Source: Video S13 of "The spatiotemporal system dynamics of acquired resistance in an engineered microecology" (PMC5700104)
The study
The authors build two non-motile E. coli strains and follow them together on rich LB agar. The killer (NB003) constitutively makes the diffusible quorum-sensing molecule AHL. The prey (DZ10) carries a circuit in which AHL bound to LuxR switches on lysis protein E; arabinose and IPTG induce LuxR. The authors ask how the populations behave in space and time.

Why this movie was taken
It tests a different killer geometry from the usual central dot. Prey was spread uniformly over the plate and killer was plated as a line from end to end through the centre, on medium without arabinose and IPTG. One whole dish is shown (probably 8.5 cm), imaged on a flatbed photo scanner at 37 °C, one frame per hour, 0 to 100 hr (clock printed). It is a scan of visible growth, not fluorescence. In some of the paper's videos a red overlay marks the local rate of brightness change; the paper states this for S1 and S4, so its use here is unsure. No scale bar.

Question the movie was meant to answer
How does growth over the plate change with time and with distance from a line-shaped killer source?

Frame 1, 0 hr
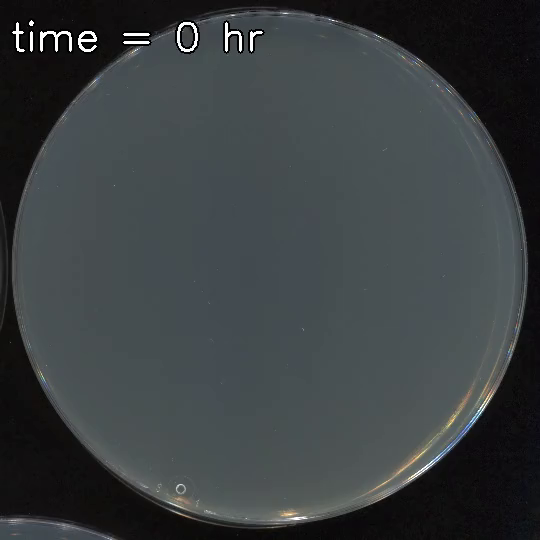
Two non-motile E. coli strains share this plate, so any pattern should come from growth, death and diffusing molecules rather than swimming. The killer, plated as a line across the dish, makes AHL constantly. AHL crosses membranes and diffuses through agar. In the prey, spread everywhere, AHL binds LuxR, and the complex switches on lysis protein E. In other work, E from phage φX174 blocks MraY, an enzyme making cell-wall precursors, so cells that keep growing burst; dividing prey should be more vulnerable than starved prey.

The medium lacks arabinose and IPTG, so prey probably holds only leaky amounts of LuxR, and whether that is enough to kill is part of the test. A line source should feed AHL outward on both sides, giving bands parallel to the line rather than rings. Both strains also draw on the same nutrients, so poor growth near the line could reflect competition as well as lysis.

At 0 hr neither population has grown enough to scatter visible light: the agar is almost uniformly clear, with no lawn and no distinguishable killer line. The cells are presumably present but too sparse for the scanner, and the frame cannot show whether AHL signalling has begun.

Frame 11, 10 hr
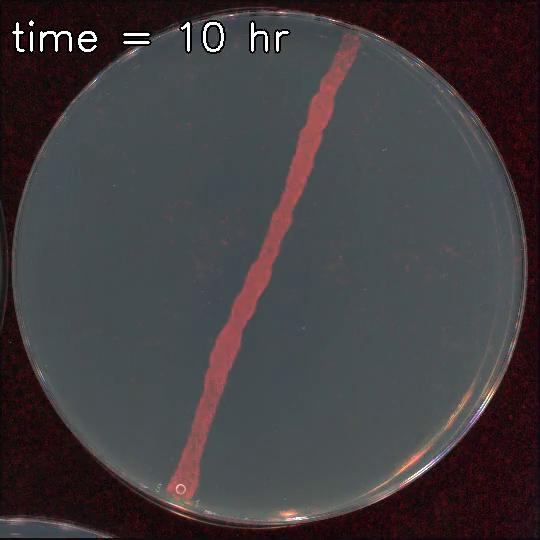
The killer has grown into view first, and no prey lawn has yet appeared. The overlay, which here too seems to mark the local rate of brightness change, is barely traceable along the line at 7 hr, patchy at 8 hr and continuous from end to end by 10 hr. While nothing is being lost, it reports active thickening rather than cell number. Hours of division below the scanner's detection limit probably preceded this. The line fills in within its own uneven outline instead of spreading, as expected of non-motile cells.

Prey is at most just detectable: by 10 hr very faint speckle is gathering into loose clusters on both sides of the line, probably its first growth, and the far edges stay clear. At typical small-molecule diffusion rates, AHL would have moved only several millimetres by now, so lysis is an unlikely cause of the delay there. A sparser inoculum or slower growth of the circuit-carrying strain is more probable. AHL output should now rise as the killer becomes denser, but no response by prey can be seen yet.

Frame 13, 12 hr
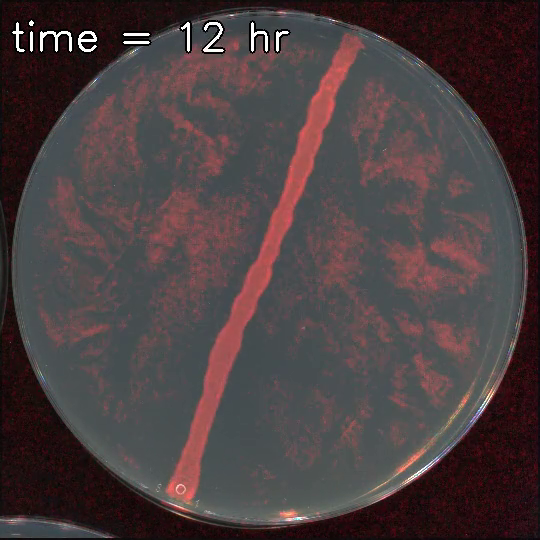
The prey is now dividing into a visible lawn on both sides of the killer, about three to four hours after the killer line first showed. Faint patches at 11 hr expand across much of the dish by 12 hr, building on the speckle already present in the same places at 10 hr.

The curved, streaky patches probably record uneven spreading of the inoculum. In exponential growth, a few-fold difference in starting density shifts the time of detection by only a few doublings. Prey thickens little beside much of the line, but near the middle patches come within a few millimetres, and equally large gaps lie far away. An AHL-dependent kill zone therefore cannot yet be separated from patchy seeding or nutrient competition. The killer keeps thickening without widening, with slightly stronger signal along its edges, perhaps because edge cells reach fresher nutrients.

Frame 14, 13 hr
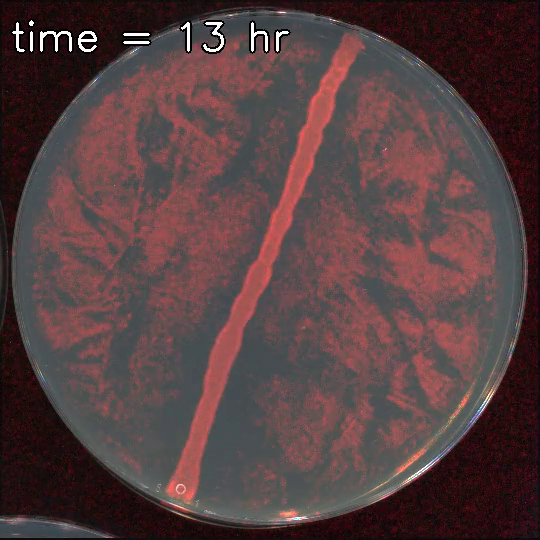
The prey is now dividing over most of the dish, and its separate patches are joining into a nearly continuous lawn. Faint speckle between the patches has thickened where it lay, while the larger gaps have shrunk but kept their outlines. Non-motile cells filling in locally would look like this, and it supports uneven seeding: sparser areas probably cross the detection limit an hour or so later.

Growth remains weak along much of the killer line, most clearly as a strip roughly 5 mm wide on both sides of its lower half. Around the middle, however, prey thickens within about 3 mm of the line, and near the top one patch grows between the line and a barer area farther out. A uniform effect of distance from the killer would not produce that. Local AHL killing or nutrient depletion may contribute, but no established lawn has visibly been lost. The killer keeps thickening within the same width, still slightly faster along its edges.

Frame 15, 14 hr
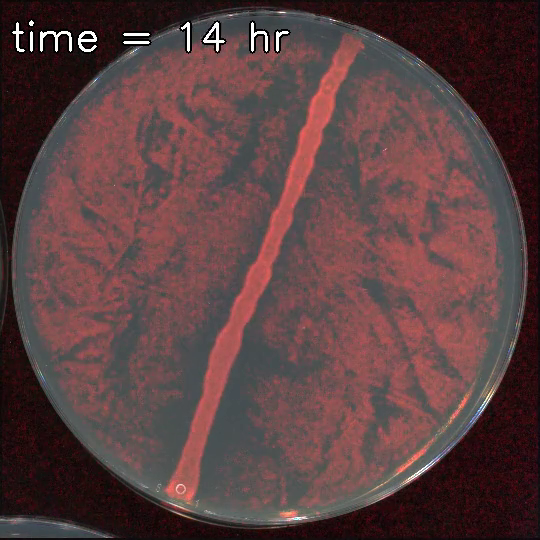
The prey is still dividing across the dish, and areas that lagged an hour ago are catching up. Many gaps far from the killer have narrowed to thin streaks or broken up, most clearly in the lower right of the lawn. The patches that appeared first no longer stand out as thickening faster, so they may be leaving exponential growth while sparser areas reach the same rate. That fits uneven seeding, with late areas delayed rather than inhibited.

The strip flanking the lower half of the killer behaves differently: it stays mostly bare, about 5-6 mm wide on both sides, while comparable far gaps shrink. This makes a local effect of the killer more plausible, through AHL-triggered lysis or nutrient depletion. It is still not uniform, because prey grows close to the line around the middle, and a few far gaps persist too. The strip never held a visible lawn, so this is growth that failed to appear, not observed killing. The killer keeps thickening without widening.

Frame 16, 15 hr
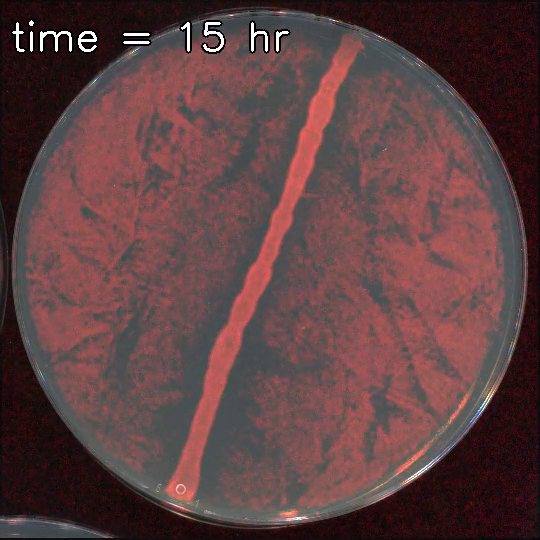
The prey lawn is now splitting by distance: prey nearer the killer has stopped speeding up, while prey farther out keeps accelerating. The overlay within roughly 15-20 mm of the line is grainy and no stronger than an hour ago, whereas toward the rim it rises by roughly 10-25%, on both sides. This holds around the middle too, where prey had established close to the line, so uneven seeding alone explains the pattern less well. The near prey is still gaining density at a steady rate, so this is a relative lag rather than an arrest.

AHL could plausibly have begun to reach prey at this range by 15 hr, and leaky LuxR might let it trigger enough lysis to offset part of the division. The dense killer could equally be drawing nutrients from the same zone, and early-growing prey may simply be leaving exponential growth first. The overlay reports net change, so slower growth and partly balancing lysis look alike; no lawn has visibly cleared. Far gaps persist as sharp streaks, still pointing to sparse seeding. The killer keeps thickening in place.

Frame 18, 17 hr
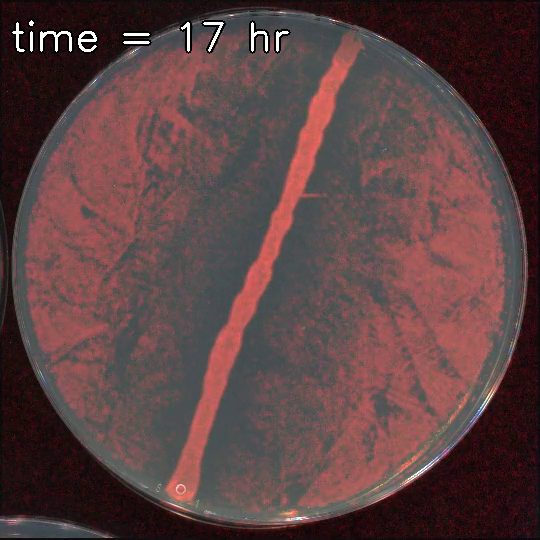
Prey near the killer has now almost stopped gaining density, and this arrest is spreading outward as a band parallel to the line. At 15 hr growth there had only ceased to accelerate. It weakens at 16 hr, and by 17 hr the overlay is nearly gone within roughly 6-10 mm of the line, with patchy growth to about 20 mm and strong growth toward the rim. The middle, where prey once grew close to the line, is now included, so uneven seeding cannot be the main cause.

AHL acting through leaky LuxR fits this timing and symmetry. Simple starvation fits less well, because the killer keeps thickening. A thin side spur, probably killer cells dragged off during plating, also strengthens inside the arrested zone. Still, dense prey may be using up local nutrients, and the overlay cannot separate arrest from lysis balancing division. No lawn has clearly disappeared.

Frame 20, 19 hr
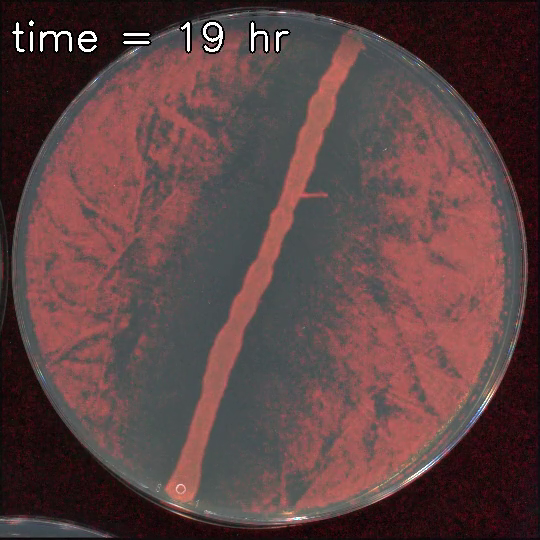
The prey is dividing into two regimes: a quiet band along the killer, and an outer lawn that is still thickening strongly. The arrest keeps moving out, by about 2-4 mm since 17 hr, so residual growth has faded to almost nothing within roughly 8-12 mm of the line on both sides. Prey just beyond it, patchy at 17 hr, has strengthened again, most clearly on the right, so the boundary is sharpening as it advances. The outer prey may have slowed briefly while switching nutrients, as E. coli does in LB, and then picked up; prey near the killer did not. Its density rises throughout, so this was a dip in rate rather than a stop.

A threshold AHL level acting through leaky LuxR would explain this split, though stronger nutrient depletion near the line could too. The killer's core is now slowing, probably from crowding and local depletion, while its edges remain more active. Its thin spur still thickens inside the quiet band, so nutrients there are probably not exhausted. No prey lawn has clearly disappeared, so lysis is still an inference.

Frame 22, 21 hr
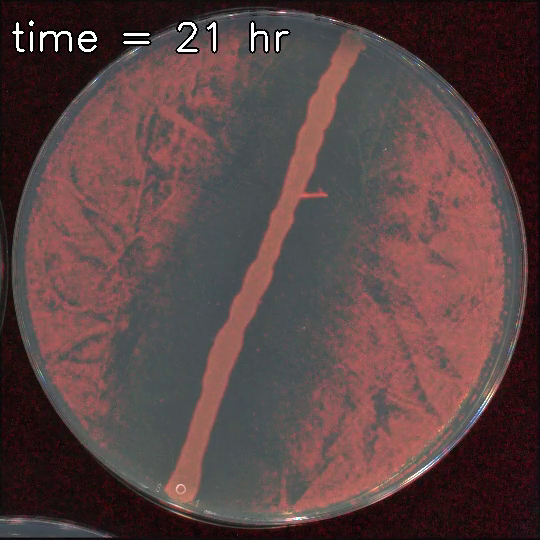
The killer-associated arrest of the prey continues to advance outward, at about 1 mm per hour. The residual prey growth along the inner margins of both lawns fades, most clearly beyond the spur and along the lower right. This widens the quiet band by a few millimetres, to roughly 10-16 mm on either side of the line. Higher AHL farther out, as the dense killer keeps secreting it, could bring more prey over the lysis threshold.

That is probably not the whole story: the outer lawn, especially on the left, is also thickening more slowly right to the rim, as expected when nutrients run down. Prey already slowing would then drop below detection first where AHL or nutrient stress is greatest.

The killer's core slows further, while its thin spur still thickens strongly inside the quiet band. Complete starvation there remains unlikely. The arrested prey has not clearly cleared, so lysis is still inferred.

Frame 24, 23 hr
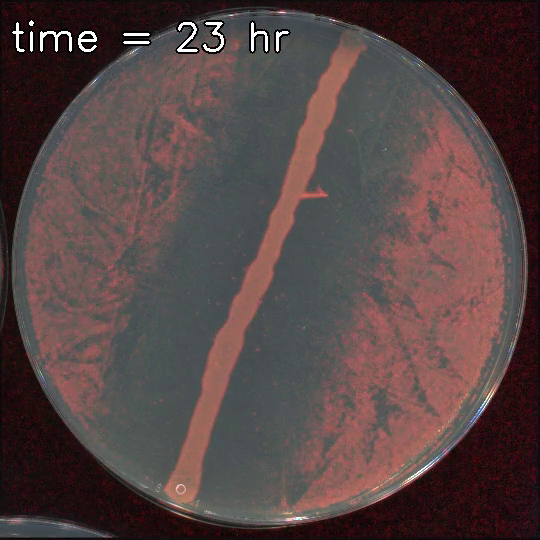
Two processes now shape the prey lawn: the killer-associated arrest creeps outward, and the outer prey, especially on the left, is running out of growth. Residual thickening along both inner margins fades by another 1-3 mm, leaving a quiet band about 15-17 mm wide on each side, consistent with AHL still building up farther out. On the left, however, the lawn becomes weak and mottled out to the rim, while some patches nearer the killer stay more active. That order does not follow an AHL gradient and better suits local nutrient depletion, with dense areas probably slowing first. The right lawn still thickens strongly, perhaps because it started later or sparser.

Small, isolated spots of growth are appearing within the quiet band, a few where faint specks existed earlier. They may be prey mutants that have lost lysis or AHL response, or stray killer cells; the scan cannot tell. Either way, like the still-thickening spur, they argue against complete starvation there. No established lawn has clearly cleared.

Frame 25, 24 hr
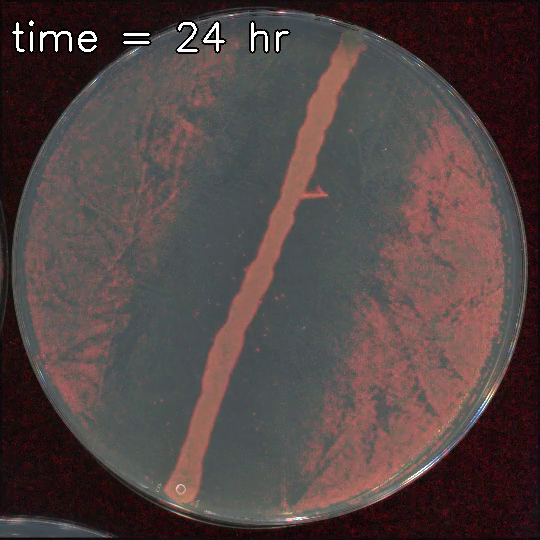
The outer prey on the left is now probably entering stationary phase, limited by nutrients rather than by the killer. Growth fades most across the interior of that lawn, well away from the line, and persists along its inner margin, near the rim and in the lower part. An AHL gradient alone would stop the inner margin first. Prey bordering poorly grown agar may instead be drawing on nutrients its neighbours left unused. The faded area keeps its pale, dense lawn, so these cells have stopped accumulating rather than visibly lysed.

The right lawn may be following a few hours behind: its interior is becoming mottled, while its ragged inner edge loses another 1-2 mm of weak growth. That retreat still fits AHL spreading, but slowing prey would also drop below detection there.

In the quiet band, the isolated spots persist, a few slightly stronger, and the spur still thickens. The band stays darker than the outer lawn, showing that its prey stopped at lower density; no clearing is evident.

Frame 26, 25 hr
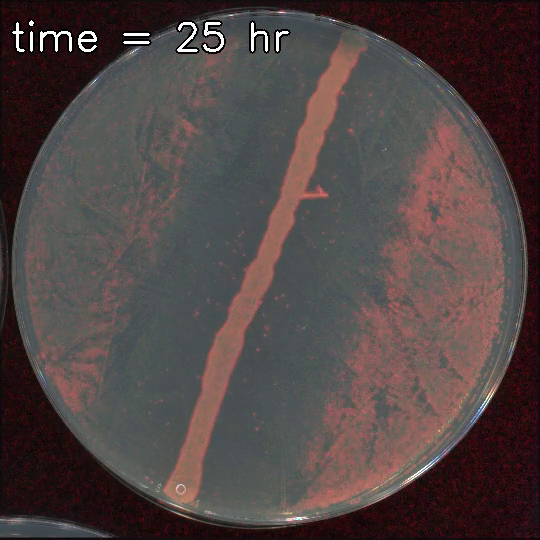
The prey is running out of growth from the inside of each lawn, and the right side now follows the left, as suspected an hour ago. The left interior has almost stopped thickening, with activity left mainly along its inner margin, in the lower part and thinly at the rim. The right interior becomes more mottled, while much of its killer-facing edge stays active. Interior prey probably shares depleted agar, whereas prey beside the sparsely grown band can draw on nutrients diffusing from it. The right edge loses only a little weak growth, so the killer-associated arrest is now nearly stalled.

Within the quiet band, more isolated spots are thickening, and several existing ones are stronger, mostly within about 10 mm of the killer. Discrete growth in fixed places looks like small colonies, from either lysis-escape prey or stray killer cells. It strengthens the case that usable nutrients remain there and that most prey is held back by something else, probably AHL. No established lawn has visibly cleared.

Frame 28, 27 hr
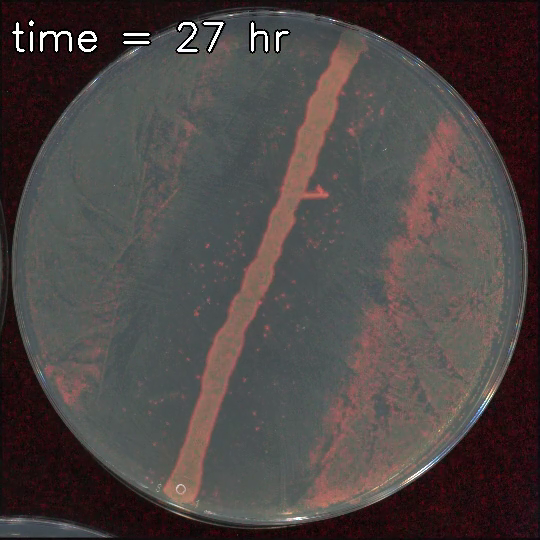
The outer prey on the right is now running out of growth from its interior outward, repeating what the left lawn did a few hours earlier. Its interior keeps a pale, dense lawn but largely stops thickening. Growth persists in a belt roughly 5-10 mm wide facing the killer, beside sparsely grown streaks and thinly near the rim. Growth beside bare streaks far from the killer strengthens the idea that prey feeds on nutrients its neighbours left unused. The left lawn is almost still, except for its lower patch and traces along the inner margin. Neither arrested edge moves much, so the killer's reach has nearly stalled.

Inside the quiet band, many more spots are thickening on both sides of the line, mostly within about 10 mm, including new clusters near the spur and its upper part. Their number and scatter make lysis-escape prey more likely than stray killer, though unproven. The killer's core slows further while its edges remain active.

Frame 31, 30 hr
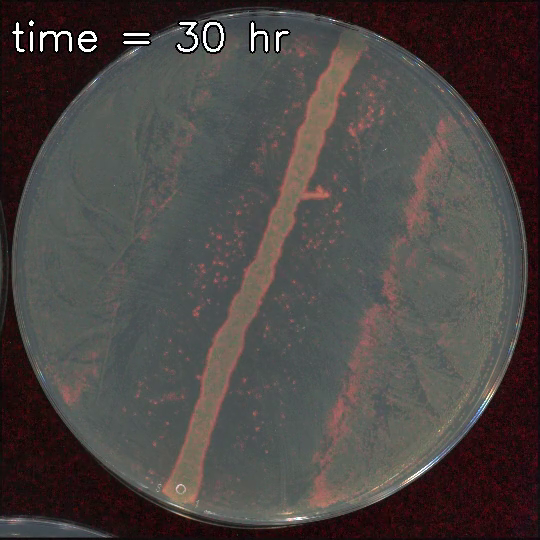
The outer prey on the right has nearly finished growing, and what activity remains has retreated to its killer-facing margin. The thickening belt narrows from roughly 5-10 mm to 3-5 mm, and it loses ground from the lawn side while its killer-facing edge stays put. An advancing AHL front would erode the opposite side, so this better suits starvation, with marginal prey still drawing nutrients from the sparsely grown band. The left lawn keeps only traces of growth along its inner margin and in its fading lower patch.

More spots thicken within the quiet band, joining older ones that stay discrete and in place. Most lie within about 10 mm of the killer, where prey grew least, and few lie in the hazier ground between there and the lawns. Lysis-escape prey would probably do best where most competitors were suppressed early and left nutrients behind, although stray killer would also cluster near the line. The killer's core slows further while its rim stays active.

The left lawn's interior is now about 5% fainter than at its peak at 27-29 hr, which may be the first net loss of prey; nothing has cleared.

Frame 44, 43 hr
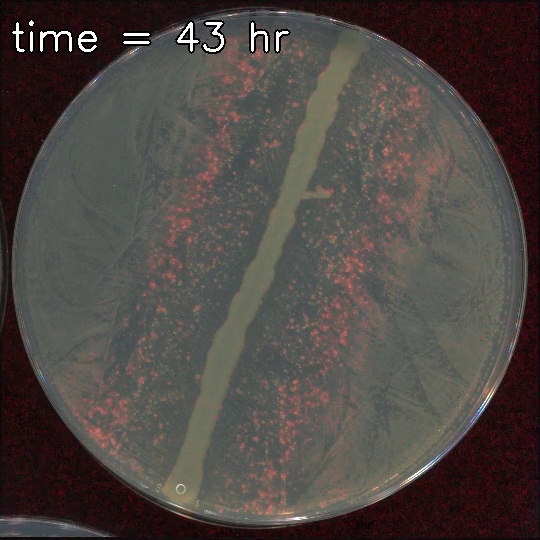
The established prey lawns now lose density, for the first time, while resistant-looking colonies fill the band beside the killer. From 30 hr the lawns fade by about a fifth in their interiors and by about a third at the rims. The loss is fastest about 20-30 mm from the killer at 30-33 hr and reaches the rims at 34-36 hr; the inner margins, which were still growing, fade less and later. The activity crossing the right lawn at 33-36 hr is this loss, since the overlay marks any change. AHL-driven lysis reaching prey that had just stopped growing fits, and a prey-only plate from the same study (Video S5) shows no such dip. Stationary cells should resist E, however; a similar E circuit lysed cells as they approached stationary phase, probably through plasmid amplification (PMC2912849), so the trigger is uncertain.

The colonies more than double in number, and their growth sweeps outward: those nearest the line largely stop, while the most active lie about 11-18 mm from it by 43 hr. So many fixed colonies make stray killer unlikely and favour prey that lost lysis or AHL response. Prey lysed nearby could be feeding them. From about 38 hr the right lawn's inner margin thickens again. The killer's core, then its rim and spur, nearly stops, probably in stationary phase.

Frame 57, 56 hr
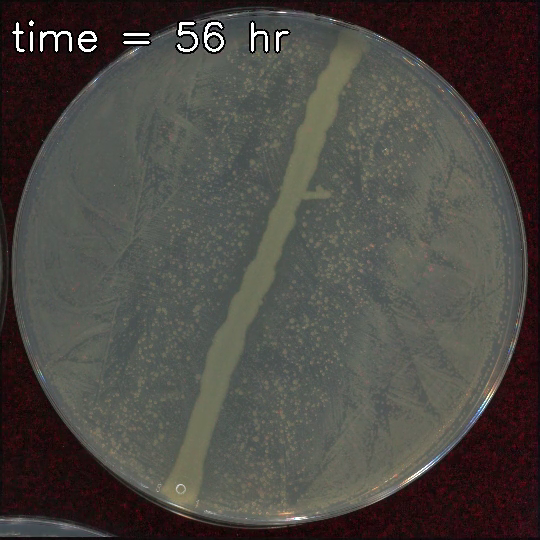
The resistant-looking colonies are running out of growth, and the loss of prey from the lawns has come to an end. Colony thickening fades along most of the left side by 45 hr. It lasts a few hours longer on the right, mainly in the upper part and near the lower rim, and by 50-52 hr only scattered spots remain. Colonies probably exhaust the nutrients left in the band, including any released by lysed neighbours. Their number hardly changes after about 46 hr.

The colonies persist as separate, pale, dense spots, and the sparse prey between them thickens only slightly, without becoming a lawn. A general release from falling AHL would probably have revived it more evenly, so heritable escape from lysis remains the better explanation, though untested. In another AHL-driven lysis strain, all colonies sequenced after prolonged induction carried mutations in the lysis gene (PMC11411163).

The lawns reach their lowest density at about 46-48 hr near the rims, then begin to recover slightly, with a few new specks in both. Along the right lawn's upper inner margin, diffuse thickening continues until about 50 hr and leaves ragged, grainy growth. The killer holds its width and density, as expected in stationary phase.

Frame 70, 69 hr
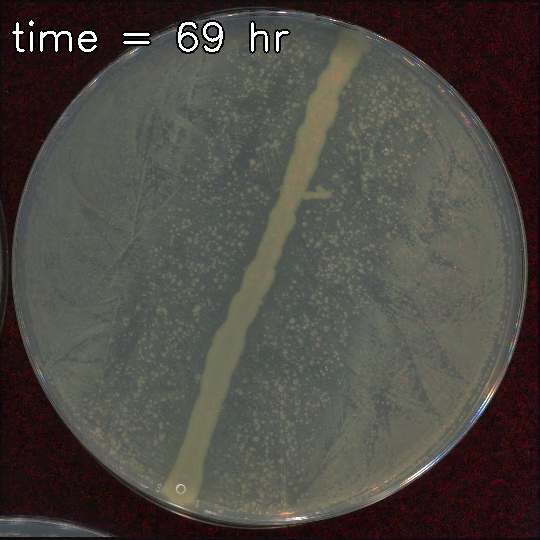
The lawns that lost prey are now being recolonised: small discrete colonies are appearing in both, and their overall density is climbing back. Roughly 100 new specks have emerged more than 25 mm from the killer on each side, on the right mainly around the sparse streaks and toward the rim. The left lawn's growth is too slow to register in the overlay but shows in the scan. Discrete growth that follows the loss looks like the same escape seen in the band, delayed with distance, and probably feeds on nutrients from dead neighbours. Some general recovery of surviving prey could also contribute.

The colonies in the band keep their positions and spacing and no longer thicken appreciably, and the prey between them still does not recover. This continues to favour heritable escape over a general release from AHL.

The killer's upper half regains diffuse signal at 67-69 hr and brightens by just under a tenth without widening. Recycling of nutrients from dead cells could allow some regrowth, but ageing or drying could equally change its opacity.

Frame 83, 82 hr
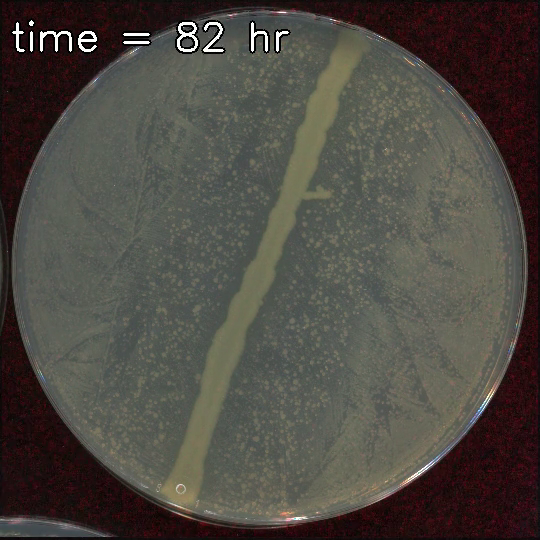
Escape colonies keep accumulating in both outer lawns, while the band beside the killer stays fixed. New specks continue to emerge more than 25 mm from the line, and the left rim lawn regains almost all of the density it lost after 30 hr. The replacement is grainy where the original lawn was smooth, as expected if scattered survivors rather than the whole population regrow. In the right lawn, weak specks in and around the sparse streaks and near the rim stay about as active as at 69 hr. Starved or lysed neighbours may be supplying the last nutrients.

In the killer, the late signal extends from its upper half toward the lower end by about 73 hr and has mostly gone by 76 hr, leaving the line about a tenth brighter in its upper part at unchanged width. It begins to dim again by 82 hr. A change passing along an already stationary line fits drying or ageing of the cell mass better than the regrowth on recycled nutrients I considered at 69 hr, though the scan cannot rule out slight growth.

The band's colonies stay put and the prey between them does not recover, even after this long. That still favours heritable escape, although starvation could now also prevent regrowth.

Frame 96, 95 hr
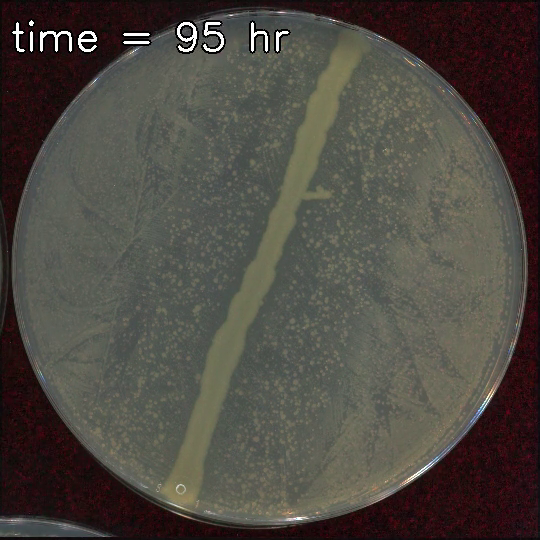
Recolonisation of the lawns is now slowing to a halt, and the plate is close to its end state. Only a few new specks join those in the outer lawns, where total density levels off by about 90 hr, close to what it was before the loss. Weak activity around the right lawn's sparse streaks and toward the rim persists at about the same level but does not visibly fill the streaks, so any remaining division is probably slow or roughly balanced by cell loss.

The killer's extra brightness fades back over most of these hours, with no change in width. A reversible change of this kind supports drying or ageing of the cell mass rather than growth.

The order with distance is therefore stable: dense killer, a band of well-separated colonies over sparse prey, then lawns now dotted with smaller colonies. AHL-triggered lysis through leaky LuxR, followed by escape, remains the best explanation for it. The scan cannot show whether AHL is still active, since starvation alone would now keep sparse prey from recovering.

